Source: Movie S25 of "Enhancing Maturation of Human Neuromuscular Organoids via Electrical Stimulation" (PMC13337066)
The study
The authors grow organoids containing spinal cord neurons and skeletal muscle from human induced pluripotent stem cells, give some of them repeated electrical pulses during culture, and compare them with unpaced controls.

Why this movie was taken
It belongs to a set of three recordings of day 60 organoids in 25 µM glutamate: unpaced control, stable pulses and increasing pulses. This one is the increasing group: 30 min of pulses every other day from day 30 to day 60, stepped up every 10 days (0.5–1 Hz, 5–10 V, 2–10 ms). The line is probably WTC-11 with GFP-tagged titin, but no fluorescence is shown. Single greyscale transmitted-light view of part of one organoid's outer border, the organoid filling roughly half the frame. Glutamate was added before recording, and the organoid sat in very little medium to limit drift. Methods give about 0.096 s per frame for the original contraction recordings (10 min for spontaneous ones); this file's playback rate is not stated and no clock is printed. Scale bar 50 µm.

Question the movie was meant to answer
In glutamate, does the organoid border move, and if so how far, how often and in what pattern?

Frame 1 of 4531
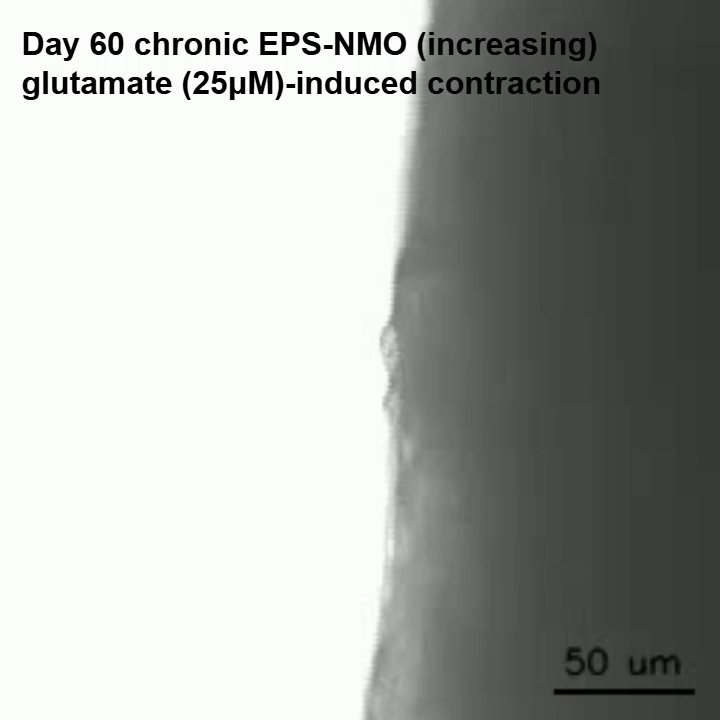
This is the outer edge of a human neuromuscular organoid, where spinal cord neurons and skeletal muscle fibres have developed together for 60 days. In such tissue, glutamate opens ionotropic receptors on spinal neurons. Excited motor neurons then fire and release acetylcholine onto nicotinic receptors at neuromuscular junctions, and the depolarised fibres release calcium from the sarcoplasmic reticulum, so their sarcomeres shorten. Vertebrate skeletal muscle is not normally driven by glutamate directly, so a contraction evoked by it would suggest a working neuron-to-muscle relay, although muscle can also twitch spontaneously and this view has no receptor blocker to separate the two.

The experiment asks how strongly and in what rhythm this tissue pulls after a month of progressively stronger pacing, which probably trained both fibres and synapses. Fibres pulling inside should drag the surface with them, so the border serves as the force readout.

Glutamate is already present. The organoid is compact and too thick to transmit much light, which hides its fibres and neurons. Its margin is continuous and gently curved, with two small knobs, probably surface cells or loosened cell remnants, that can serve as landmarks. One frame cannot tell whether the muscle is relaxed or already shortened, so this is only a reference position.

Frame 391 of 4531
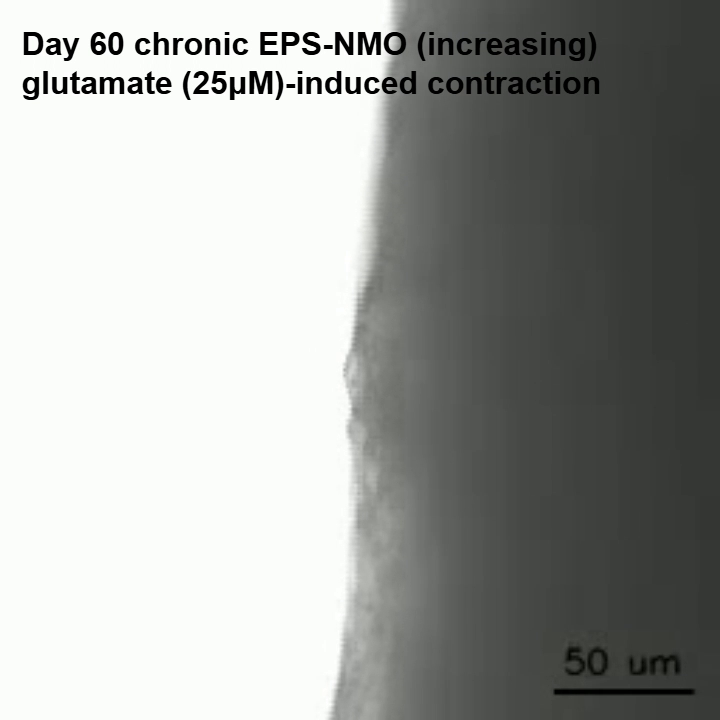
The organoid is being carried slowly outward as a unit, and a small group of fibres near the lower end of this border has probably twitched once on top of that creep. Over the whole stretch both surface knobs and the margin move the same way, about 16 µm in total, outward and along the border. The knobs keep nearly the same spacing, so the surface between them is not measurably stretched or shortened.

About 12 s in, at the original frame rate, the lower end is drawn in roughly 4 µm and the surface below the knobs 2–3 µm, while the knobs barely move and the upper end shifts slightly outward. It has recoiled within about a second. That speed, the reversal and the local pattern fit fibres shortening briefly, more than an organoid sliding in its dish.

The one-way creep more likely reflects drifting, settling or rolling in the thin layer of medium. Slow relaxation of sustained muscle tone, or contraction elsewhere pushing this side outward, could also contribute. One weak twitch cannot show whether glutamate-excited neurons or the muscle itself started it. Larger contractions will have to be judged the same way, as quick, reversible movements on top of this drift.

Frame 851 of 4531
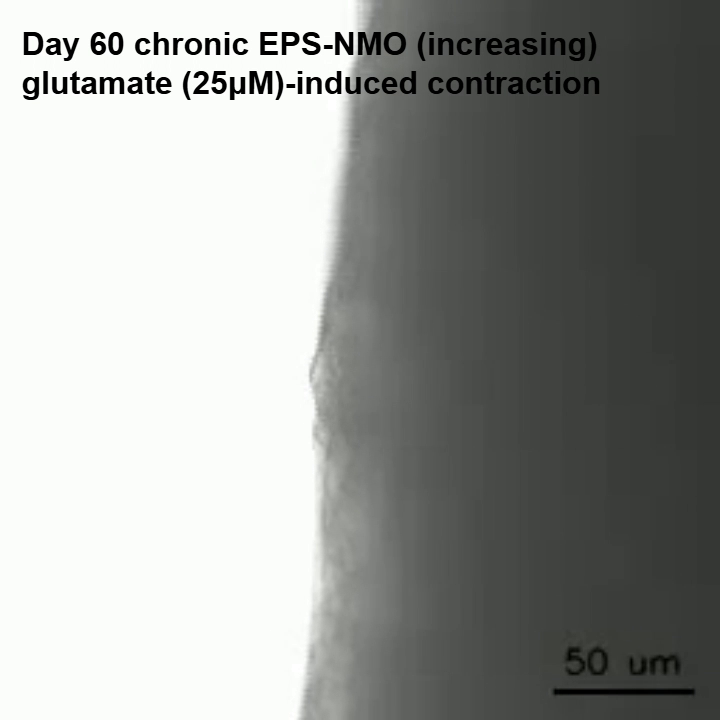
The organoid keeps creeping outward, with one small, brief inward tug that could be a weak contraction. Both surface knobs and the margin advance about another 12 µm, with only about 2 µm of slip along the border.

Roughly two thirds of the way through, the whole visible margin moves in about 2 µm, including the upper end, and returns within 1–2 s at the original frame rate. The earlier local twitch pulled only the lower end and the surface just below the knobs. This shared shift could be weak shortening of deeper or distant fibres, or a momentary tilt of the organoid, and the border cannot tell which. The knob spacing barely changes, so nothing shows shortening confined to the surface here.

The border's upper part advances 2–3 µm farther than its lower part over the interval, and the second knob becomes less distinct. A body tilting or rolling slightly as it drifts would do this, and that seems the likeliest cause of the creep. A slow change in muscle tone elsewhere remains possible. So far the muscle shows only weak, isolated movements, so strong drive from the glutamate-excited neurons is not yet evident.

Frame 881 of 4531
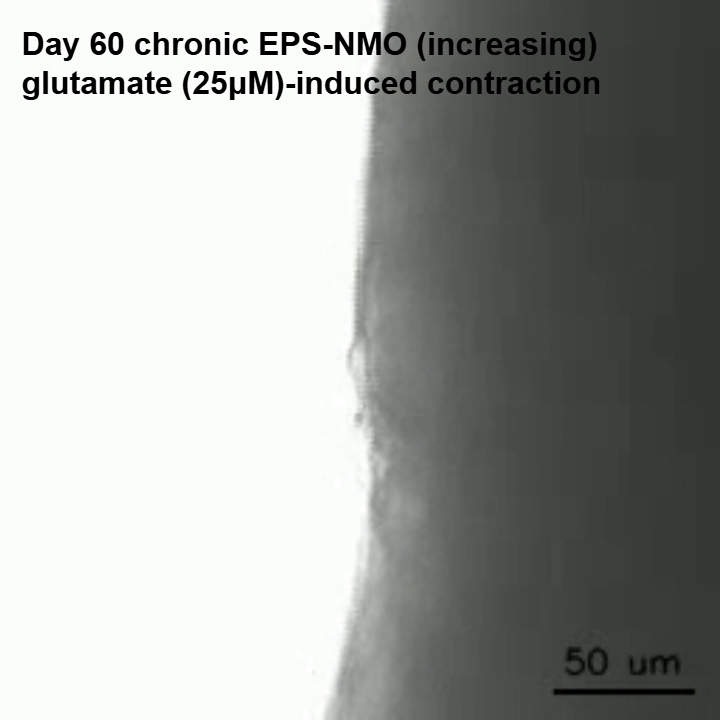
Muscle inside the organoid is now probably contracting strongly, giving the first large pull. The surface reverses its slow outward creep and is drawn inward about 15 µm at the first knob, more than tenfold faster than the earlier drift and well beyond the few micrometres of the earlier twitches. The pull builds, is fastest in the middle of this interval and has nearly stopped by its end, with the tissue still held in and no relaxation yet.

The surface just beyond the knobs sinks farthest, about 18 µm, while the visible border moves only about 7 µm at its upper end and 12 µm at its lower end, so the margin becomes concave. That dent suggests fibres anchored near this stretch are shortening, which plain drift would not do, although some tilting or rolling may contribute. The knobs keep their spacing, so the patch between them is carried along rather than compressed.

If the original frame interval applies, this took about 3 s, longer than a single twitch. Repeated motor neuron firing, or staggered fibre recruitment, could sustain it; spontaneous muscle activity remains possible.

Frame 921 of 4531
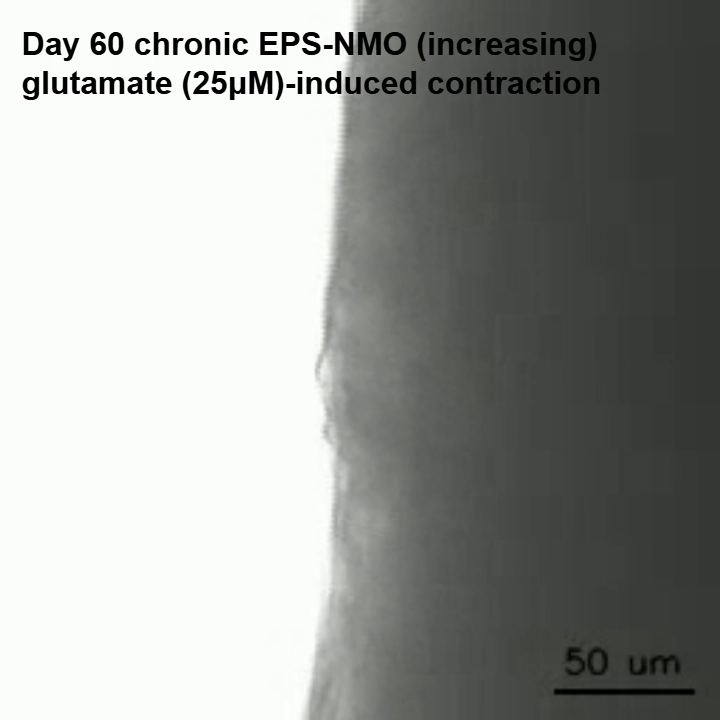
The muscle pulls once more, then relaxes, and this recoil makes contraction far likelier than drift as the cause of the inward movement. My last note took the pull as nearly over, but it only paused. The knobs are then drawn in about another 6 µm within roughly 0.6 s at the original frame rate, and the dent sharpens while the lower end of the border hardly moves. A second motor burst or newly recruited fibres would explain such a step.

The surface then moves back out about 17 µm over 2–3 s, ending near its pre-pull position as the dent flattens. Presumably SERCA pumps return calcium to the sarcoplasmic reticulum, cross-bridges detach and stretched tissue, including titin, springs back. A recoil this slow suggests fibres switching off at different times, slow calcium removal in immature fibres or viscous tissue drag. Reversibility supports active shortening, but does not show whether glutamate-excited neurons triggered it.

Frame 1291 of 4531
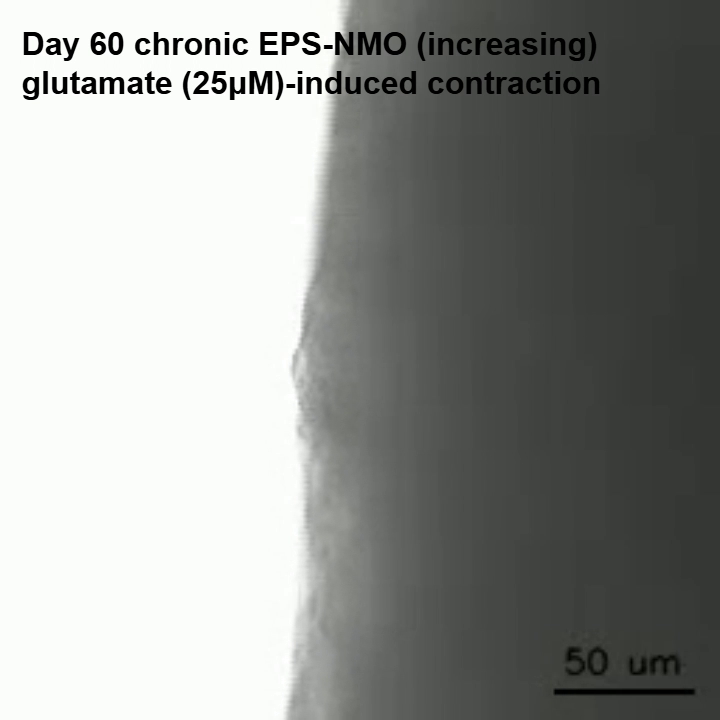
The muscle is finishing its relaxation, and then fibres near the lower end of the border probably twitch briefly on their own. The first knob moves out about 9–10 µm, nearly 4 µm of it in the first sixth of the interval, then ever more slowly until it almost stops. Contractile force may be fading while matrix, cell adhesions and stretched fibres re-extend viscoelastically, a slow tail after the fast recoil. The dent keeps filling out where the pull was deepest.

About a second before the interval ends, the lower end is drawn in 3–4 µm and has mostly recoiled by the next second, while the knobs and upper end hardly move. This is the same place and size as the first weak twitch of the recording, so one small group of fibres, or the motor neurons reaching it, may be more excitable than the rest.

The margin ends several micrometres beyond its pre-pull position, so continuing drift or tilt, or release of older muscle tone, must add to the recovery. The earlier creep also slowed, so it may partly have been relaxation from a contraction before recording, rather than drift alone.

At the original frame rate this lasts about 35 s. A long gap between strong pulls, with weak local activity inside it, fits intermittent bursts better than rhythmic twitching.

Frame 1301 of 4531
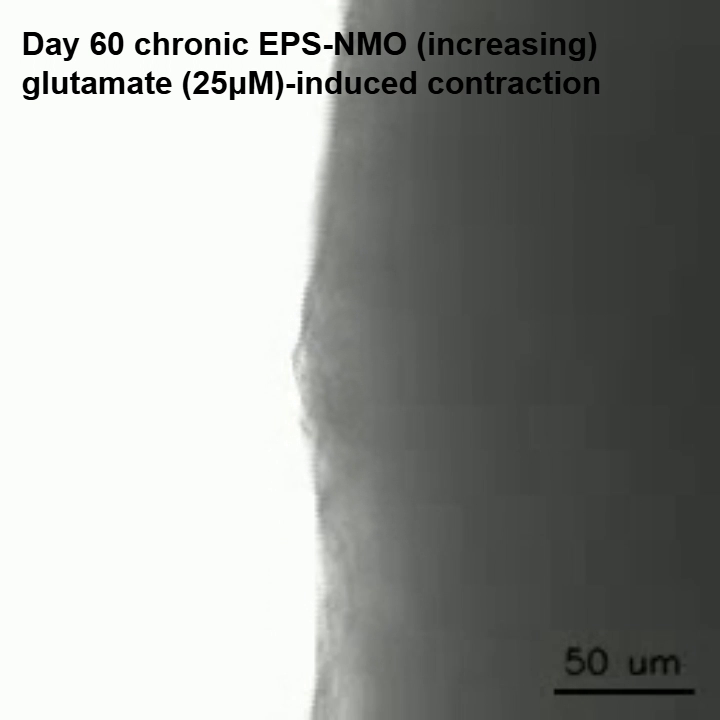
The fibres near the lower end of the border pull again, harder than in the twitch a second or so before. Within about two frames (roughly 0.2 s at the original rate), the border below the knobs is drawn in, most at its lower end, by about 8 µm. It then stays near that position for the rest of the interval, about 1 s in total, with no clear relaxation yet. The first knob is barely drawn in and instead slides about 3 µm along the border, away from the pulled side, while the upper margin hardly moves.

The surface therefore bends near the knobs rather than turning as one rigid body, although some tilt may contribute. The earlier large pull built over about 3 s, was deepest just below the knobs and moved the lower end less. Here a local group near the lower end is probably shortening almost together, and repeated motor neuron spikes or slow calcium removal could hold the tension. A weak twitch followed by a stronger, held pull in the same place suggests that drive to this group is building. This supports intermittent, regional activity, but a spontaneous origin cannot be excluded.

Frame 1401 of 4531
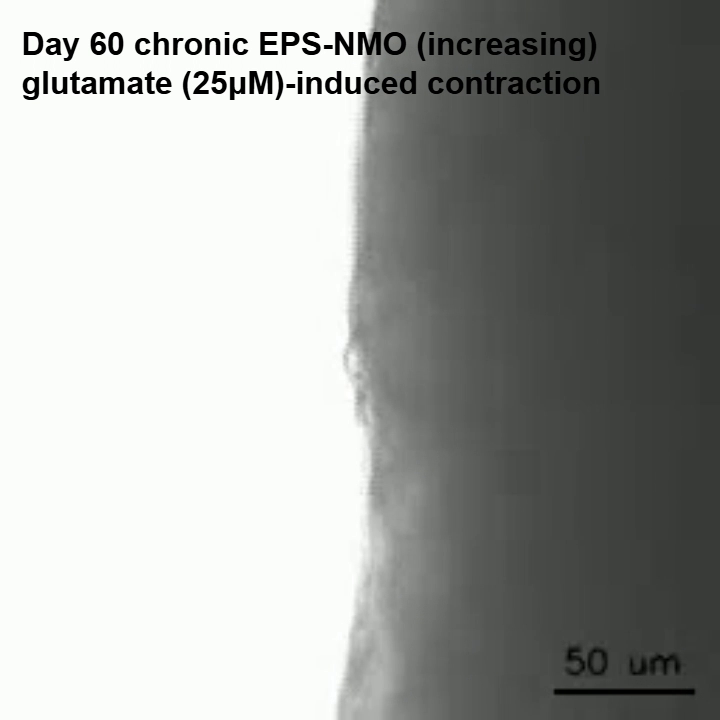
The muscle gives its largest contraction so far, almost at once, then relaxes slowly. Within about 0.4 s at the original frame rate, the first knob and the surface around it are drawn in roughly 50 µm, while the upper end of the visible border moves about 35 µm and the lower end about 28 µm. The 8 µm pull in my last note now looks like a prelude, with many more fibres recruited together, probably by a stronger motor neuron burst or by excitation spreading within the muscle. Movement of the whole border could combine shared shortening with some tilt, but the deep dent, the folding in of the knobs and the crumpled surface below suggest local compression by fibres beneath.

The knobs begin to ease as soon as the peak is passed but keep most of the pull for about 3 s, while the lower end is drawn in a little farther before it too turns back. The tissue then moves outward over about 7 s in uneven steps as the puckering smooths. The first knob is still about 18 µm inside its starting position, so recovery is incomplete. Prolonged neuronal firing or slow calcium clearance could sustain tension, with viscoelastic tissue slowing the return. This fits intermittent bursts of varying strength, though spontaneous muscle activity remains possible.

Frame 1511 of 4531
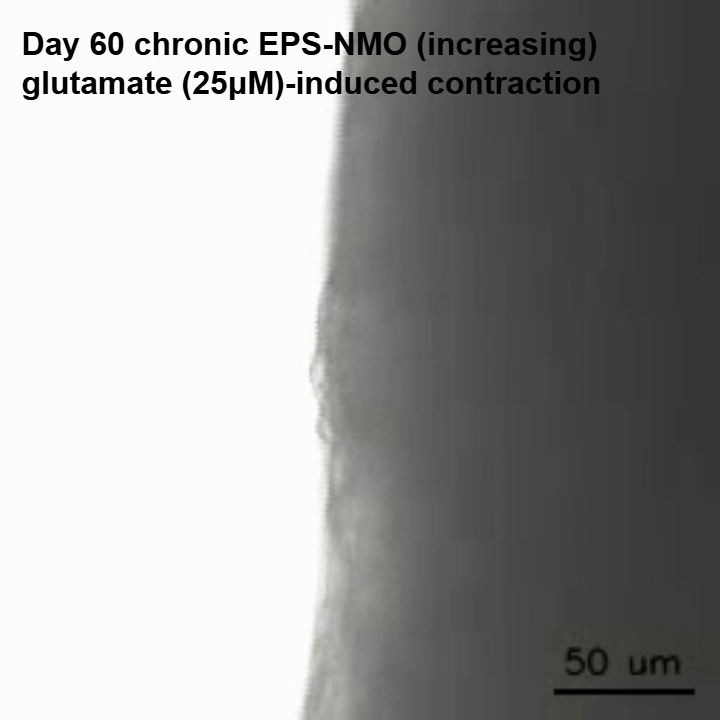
The muscle keeps relaxing after the large contraction, and no new pull is seen in the sampled moments. The first knob moves out about 12 µm over roughly 10 s at the original frame rate, leaving it around 6 µm inside its pre-contraction position. This is several times slower than the recoil in my last note and somewhat uneven, but without a clear reversal. The surface just below the knobs recovers most, about 15 µm against 8 µm at the upper end, so the dent fills where compression was strongest. The knobs also slip about 4 µm back along the border, and the second becomes distinct again as the surface unfolds.

Most fibres have probably switched off by now, leaving re-extending fibres and matrix, or a few slowly relaxing fibres, to set this tail. Some tilt or drift may add to it. The quick-then-slow recovery resembles that after the first pull, supporting a mechanical property of the tissue rather than continued neuronal drive, though this view cannot separate them.

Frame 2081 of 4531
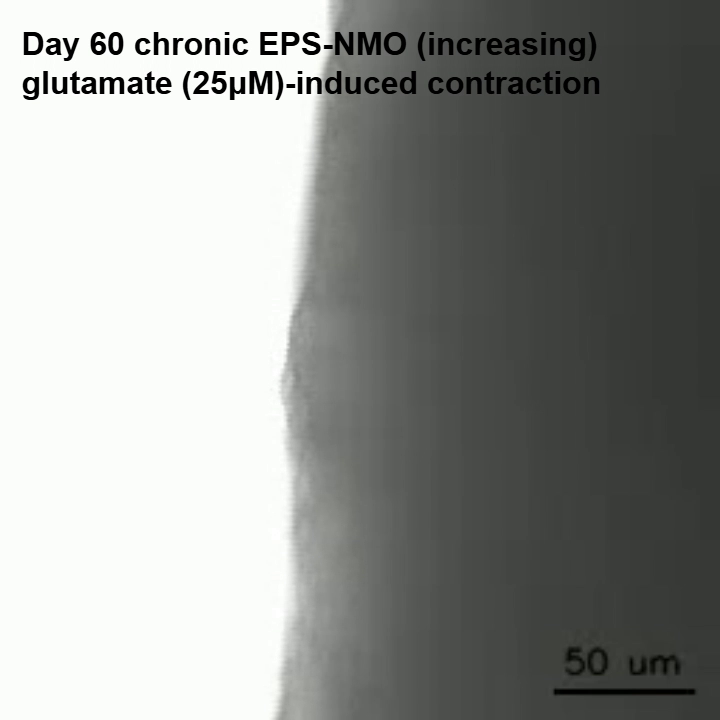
The muscle seems to have returned to rest, and the tissue is finishing its slow recoil with no new pull that stands out. The first knob moves out about 10 µm over roughly 55 s at the original frame rate, half of it in the first sixth, then nearly stops. The surface below the knobs recovers most, about 13 µm against 8–9 µm at the border's ends, so the last of the dent fills and its folds smooth away.

This decelerating tail repeats the one after the first pull, as expected if matrix and fibres re-extend viscoelastically once cross-bridges detach. The knob again ends a few micrometres beyond its pre-contraction position and slides about 5 µm along the border, while the second knob loses definition. Some rolling or settling therefore probably adds to the recovery, though fading muscle tone could too.

An early inward nudge of little more than 1 µm is shared by the whole border and gone within a second, so it could as well be tilt as shortening. A long rest after a strong burst still fits intermittent activity.

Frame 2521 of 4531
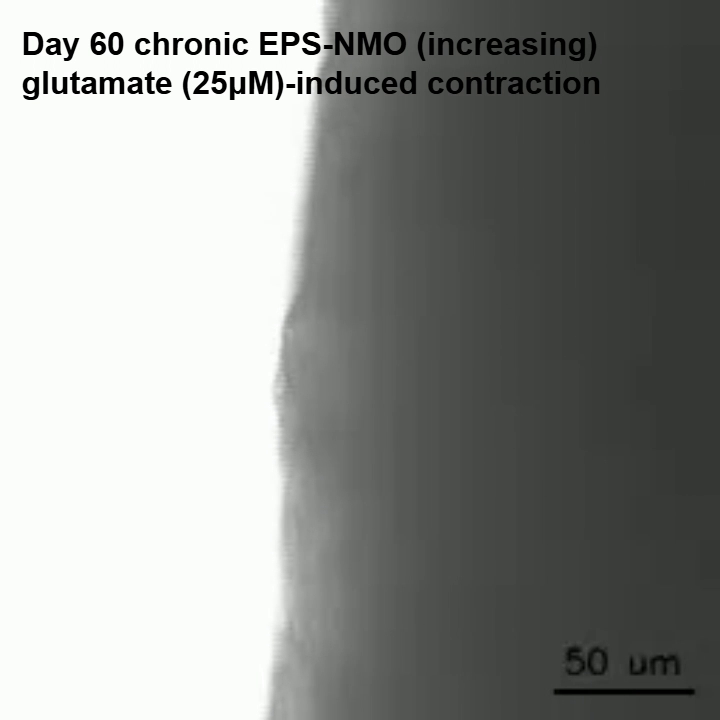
The muscle remains at rest, with no new pull down to about a micrometre. The first knob moves out only about 2–3 µm over roughly 42 s at the original frame rate, most of it in the first half, and the border below gains slightly more, about 3–4 µm. This is probably the last of the viscoelastic recoil, mixed with slight settling or tilt.

The creep is now several times slower than before the first pull. A constant drift would not fade this way, so the early movement may partly have been recovery from an unseen contraction, though an organoid settling to a stop would also slow.

No pull has come for nearly 2 min since the large contraction, against about 40 s between the first two episodes. With glutamate presumably still present, synaptic depression, receptor desensitisation or inhibition could be silencing the motor circuit, but irregular spontaneous activity would also leave such gaps. Only twitches briefer than a second, or smaller than about 1 µm here, could have escaped notice.

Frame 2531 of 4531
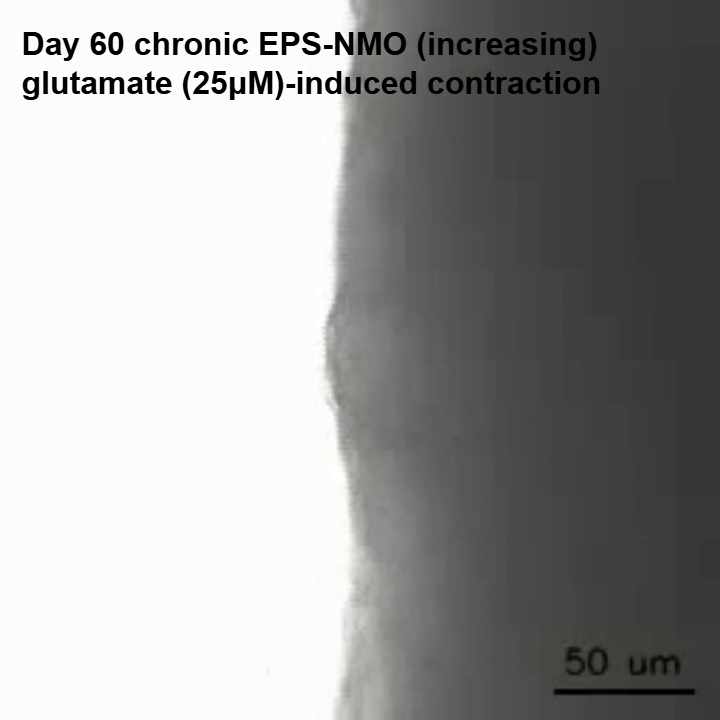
The muscle has just contracted again, ending nearly 2 min of rest with an abrupt regional pull. Within about 0.5 s at the original frame rate, the border well below the knobs is drawn in about 26 µm, the lower end about 24 µm, the knobs about 17 µm and the upper end only 9 µm. The tissue then holds this position for another 0.5 s, with at most slight easing at the lower end.

This uneven pull resembles the 8 µm one that preceded the largest contraction, so the same group of fibres is probably shortening again, now in greater numbers. A fold newly sharpens below the knobs, suggesting compression by fibres beneath it, although some tilt may add to the shared movement. Such a fast onset suggests near-synchronous recruitment, as a motor neuron burst would give, with continued firing or slow calcium clearance holding tension.

Any silencing during the gap was therefore temporary. Spontaneous activity still cannot be excluded.

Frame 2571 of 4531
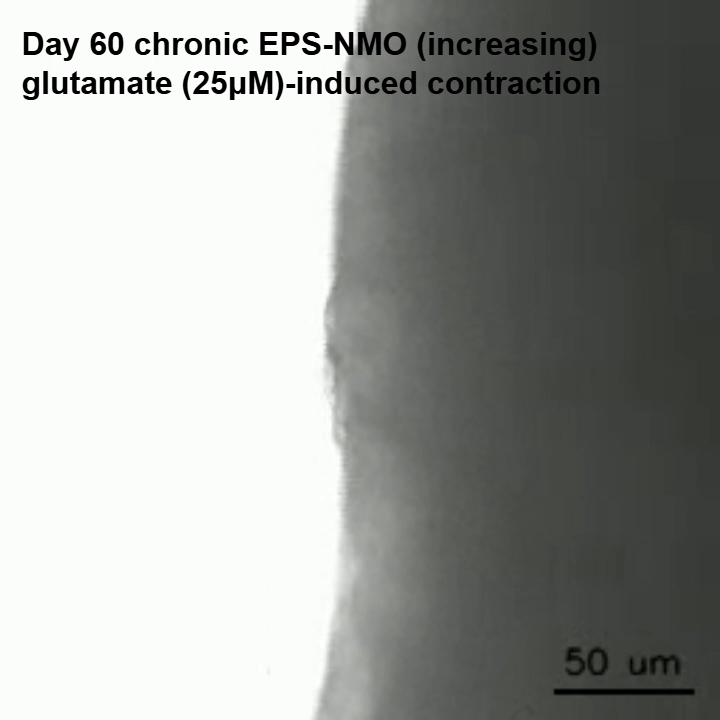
The muscle pulls a second time, then begins relaxing within a second, so the hold in my last note was only a pause. Within about 0.7 s at the original frame rate, the knobs are drawn in roughly another 17 µm and the dent below them about 20 µm, while the surface puckers. The upper end, which barely joined the first step, now moves about 18 µm. Fibres in that region were probably recruited late, by a spreading motor burst or by muscle activity itself. The total reaches about 35 µm at the knobs and just over 40 µm in the dent, somewhat less than the largest contraction.

The surface then recoils over about 3 s, not smoothly but with a halt of nearly a second partway, after which it moves out again. The knobs regain about 17 µm and the dent smooths, but the margin remains some 16–20 µm inside its resting position. Groups of fibres switching off one after another, or repeated weak firing during relaxation, would give such a stepped recoil. The regional pull has largely faded, leaving a more uniform displacement that may be residual tension, viscoelastic lag or tilt. Stepwise pull and slow recoil repeat the earlier episodes, but the trigger remains unproven.

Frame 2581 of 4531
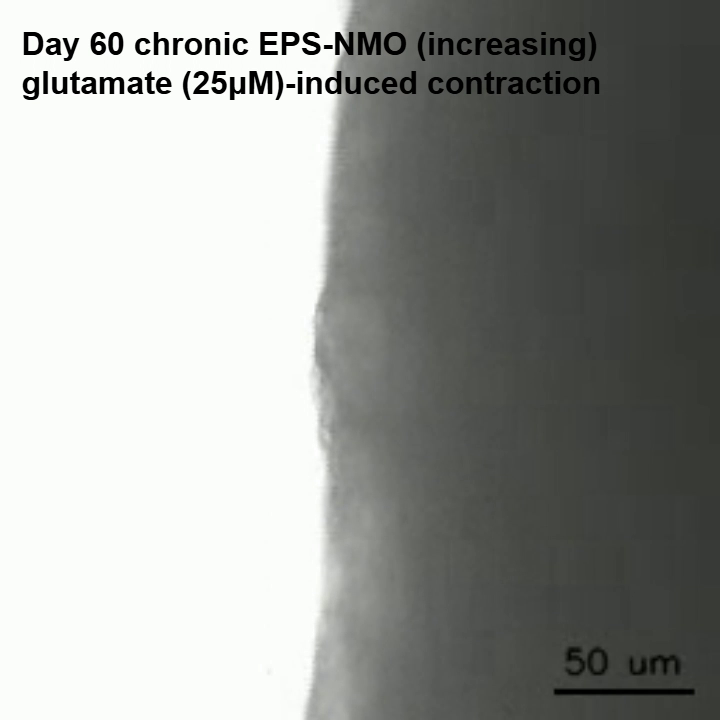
The organoid's margin jumps outward and then stops, another step in a recoil that already paused once. Within about 0.2 s at the original frame rate, the whole visible border moves out about 4–6 µm, slightly more just below the knobs. It then stays there for the remaining 0.8 s, still roughly 10–15 µm inside its resting position. The step is faster than the average recoil, and the puckered surface barely changes shape as it slips about 2 µm along the border.

Purely viscoelastic relaxation should slow smoothly, so something probably let go or pushed. A second step of this kind suggests that fibres are switching off in groups, or are being weakly reactivated between steps. The nearly uniform movement also fits the organoid slipping or rolling against the dish, with thin medium letting it stick and release, and fibres elsewhere may have twitched and shifted this side outward. Missing frames could exaggerate the abruptness. The step does not settle whether the leftover displacement is local shortening, shared tension or tilt.

